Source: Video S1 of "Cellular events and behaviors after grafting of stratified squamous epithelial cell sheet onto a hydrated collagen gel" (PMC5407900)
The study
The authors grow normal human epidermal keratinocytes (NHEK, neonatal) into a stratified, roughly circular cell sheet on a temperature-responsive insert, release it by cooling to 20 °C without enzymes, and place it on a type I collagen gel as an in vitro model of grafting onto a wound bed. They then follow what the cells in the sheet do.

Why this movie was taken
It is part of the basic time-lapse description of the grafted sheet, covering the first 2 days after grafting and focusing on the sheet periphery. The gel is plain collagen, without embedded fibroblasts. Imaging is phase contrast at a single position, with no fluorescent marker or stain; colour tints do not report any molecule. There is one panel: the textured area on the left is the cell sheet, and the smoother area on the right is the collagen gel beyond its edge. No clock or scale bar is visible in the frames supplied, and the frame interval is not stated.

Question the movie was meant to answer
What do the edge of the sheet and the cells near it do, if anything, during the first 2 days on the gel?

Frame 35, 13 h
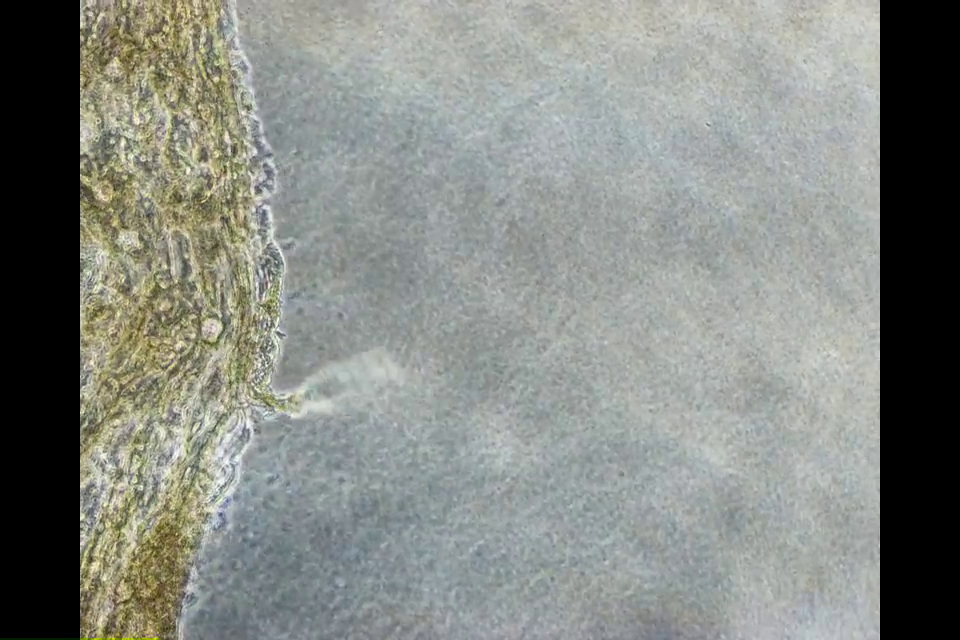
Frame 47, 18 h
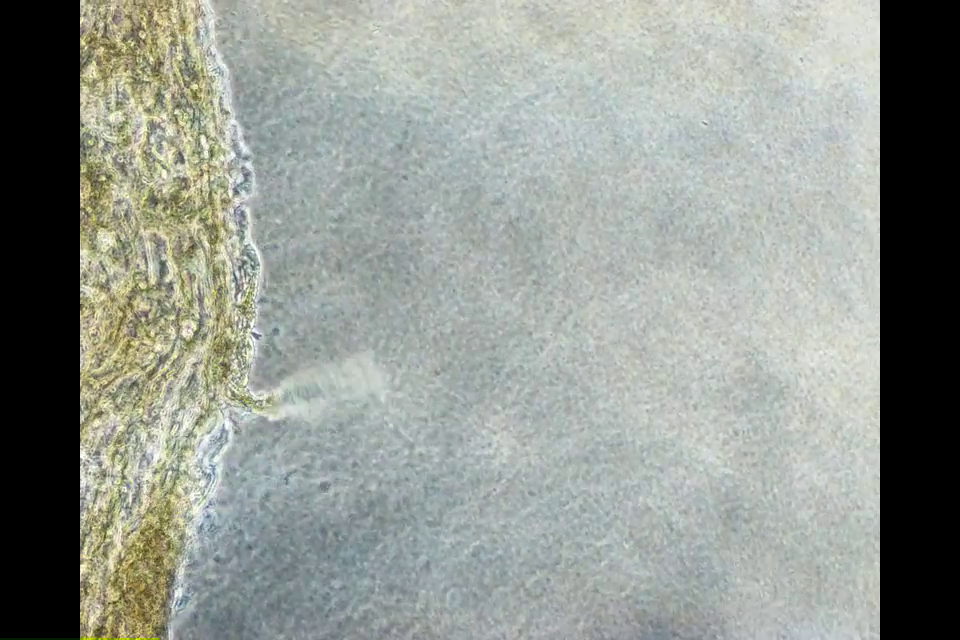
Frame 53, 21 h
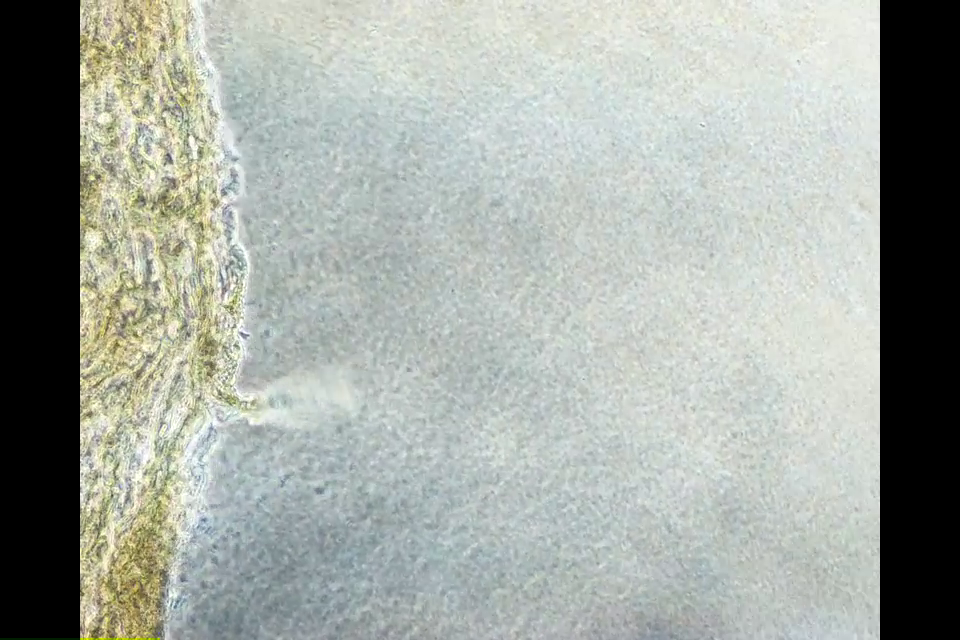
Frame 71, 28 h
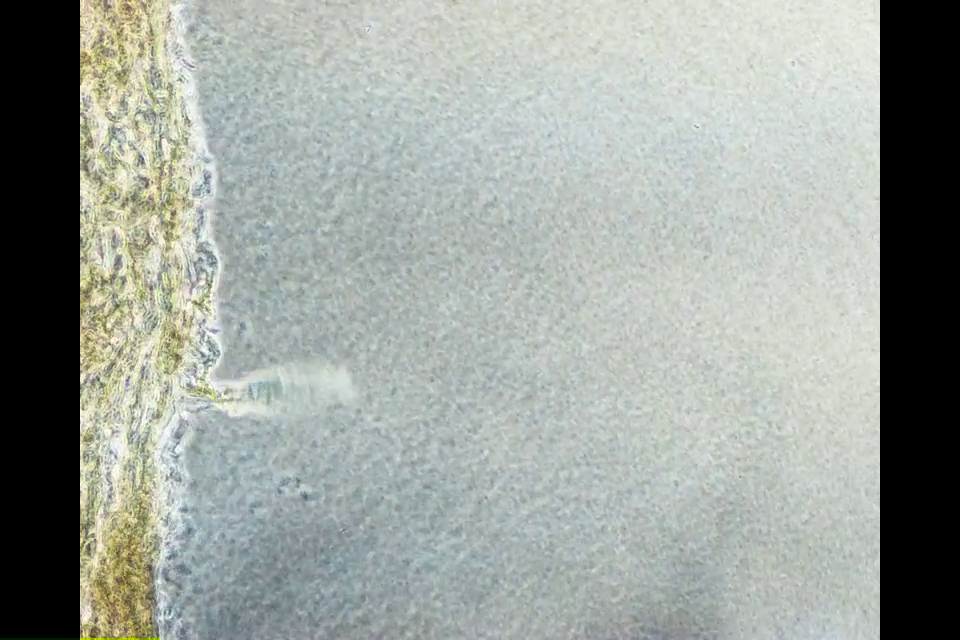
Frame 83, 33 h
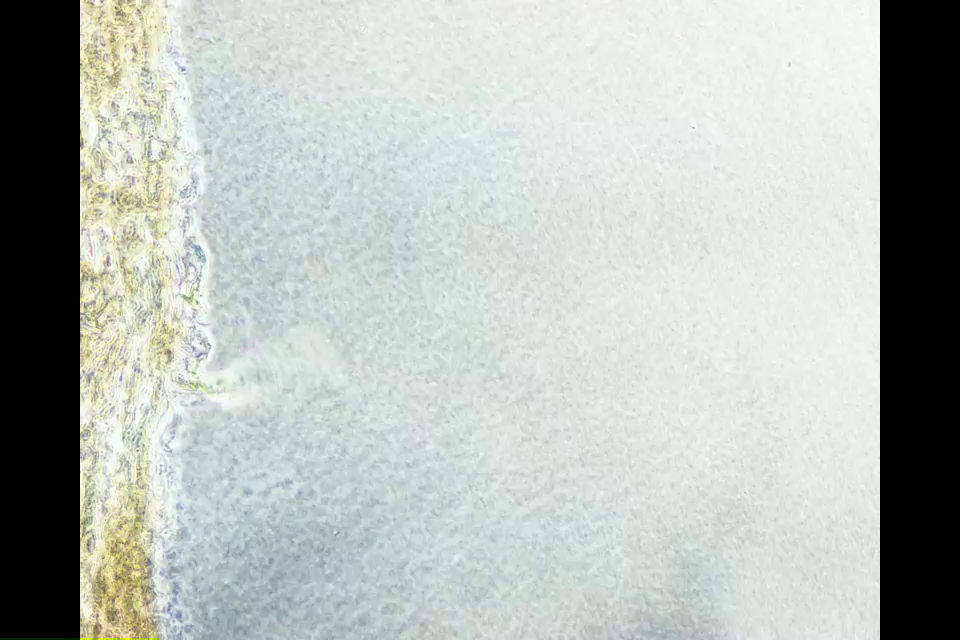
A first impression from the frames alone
Fringe of small cell-sized profiles forms at the edge while the dense layers are still retracting. Seen: from about 13-21 h small profiles appear outside the dense layers, form a continuous band two or three profiles wide by 28 h, and later move outward with the tissue without widening. Known: in stratified keratinocytes the basal cells are the adherent, motile layer. Inference: basal cells may emerge while the upper layers still pull inward, so the layers would be sliding over each other. The constant width is odd for free migration and suggests the fringe stays tethered to the sheet. The alternative is that contraction uncovered cells left behind at the rim.

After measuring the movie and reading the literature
Rim of cells appears around a shrinking sheet
While a grafted sheet of skin cells is still shrinking on its collagen bed, a rim of cells becomes visible along its lower edge within about a day, mostly because the thick layers draw back faster than the rim does, and after about 29 hours both move outward, broadly as the authors already describe.

Do cells at the lower edge of a grafted keratinocyte sheet emerge from beneath it while the upper layers still shrink? The decisive tests could not be run: no fringe cell could be followed individually, and the movie has no marker or side view. What follows is edge position, in six adjacent bands of one margin.

The fringe is real. Small profiles lie outside the dense tissue at about 13 h, in patches at 18-21 h, and as a continuous band by 28-33 h. The file holds about 41 distinct images.

Bare gel slides about 40 px toward the sheet on screen, so positions were corrected for it. The dense edge then retreats 24-57 px by about 29 h in 6 of 6 bands. Between 12-15 and 27-31 h the fringe widened in 6 of 6, because the dense edge withdrew further than the outer edge. The outer edge itself moved outward beyond error in only 1 of 6; it stayed put in 3 and retreated in 2. This count speaks against cells generally crawling out while the layers retract, and favours uncovering of cells that hold on the gel.

After about 29 h the dense edge advances 27-33 px in 6 of 6 bands and the outer edge in 5 of 6. Uncovering cannot do that. Yet the fringe ends beyond its early line in only 3 of 6, and its width held in 3 and shrank in 3, so constant width is not a general feature and tethering is not shown. Vertical drift was not removed and may inflate the advance by about 5 px.

Uncovering alone is not universal. Above the tag, tissue slid about 60-90 px over the gel without a similar band, judged by eye. In Video S5, the only other movie of days 0-2, retraction left bare gel until fringe cells appeared at about 28-33 h. The reversal near 29 h did not repeat there. Day 2-4 movies start with a fringe and extend it.

The paper already has the idea. Peripheral cells are 'not only' due to upper-layer shrinkage 'but also' to basal migration, layers 'showed different movements', and Fig. 7B,E draws opposite arrows for the first two days. Day 7 staining finds basal markers at the leading edge, but identity at 13-48 h is untested. Basal cells migrating under still suprabasal cells are also known in mouse scratch wounds. What remains is timing in one field: a visible rim within a day, and an edge that turns outward at about 29 h. That is a small refinement of a published account.

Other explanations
(1) Pure uncovering of stationary cells: fits 3 of 6 bands at 12-31 h within error; 2 of 6 retreat and 1 advances. About 45% as the main cause of first appearance; excluded as the cause of the late advance.
(2) Outward crawling from beneath while the dense layers retract (the reader's inference): 1 of 6 bands. About 20% as the main cause of first appearance.
(3) The margin thins, flattens or settles into focus, without cells changing position: not tested, no side view. About 25%.
(4) Mixture or other: the remainder.
(5) Drift: real, 40 px; removing dx leaves the effect, residual dy bias is a few px. Whether stage or gel moved is undecided.
(6) Halo, compression, debris: account for the early 6-13 px and band 524's jumps, not the later cell-like band.
(7) Proliferation: unlikely; Ki67 falls after grafting in the paper.

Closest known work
Nearest: PMC5407900 (the source, opened): same sheets, same two causes for peripheral cells, same two-layer scheme. Left as new: only the timing and gel-corrected edge positions in one field. PMC7723264 (opened, passages): in mouse scratch wounds only basal keratinocytes migrate, from about 20 h, while suprabasal cells stay; differs in being in vivo, with cells tracked, and without a contracting upper layer. PMC9799093 (opened, passages): HaCaT migration from fibrin droplets, loosely related. Corrigendum PMC6609560 could not be opened. Other search hits were seen as openings only.

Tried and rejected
Large far-field drift boxes gave a false zero because they took in the static black border; replaced by local gel patches. The first outer-edge threshold was unstable, replaced by contiguous texture. Single-profile tracks jumped and were dropped. Gel pulling by cells: drift is nearly uniform, so it cannot be separated from stage or whole-gel shift. A profile moving outward in S5 row 530 may be a fibroblast and was not counted. Automatic S5 widths vary from 0 to 56 px because of gel texture and fibroblasts and do not show a clean onset; S5 onset rests on images and kymographs. Constant fringe width as evidence of tethering: rejected, as it held in only 3 of 6 bands.

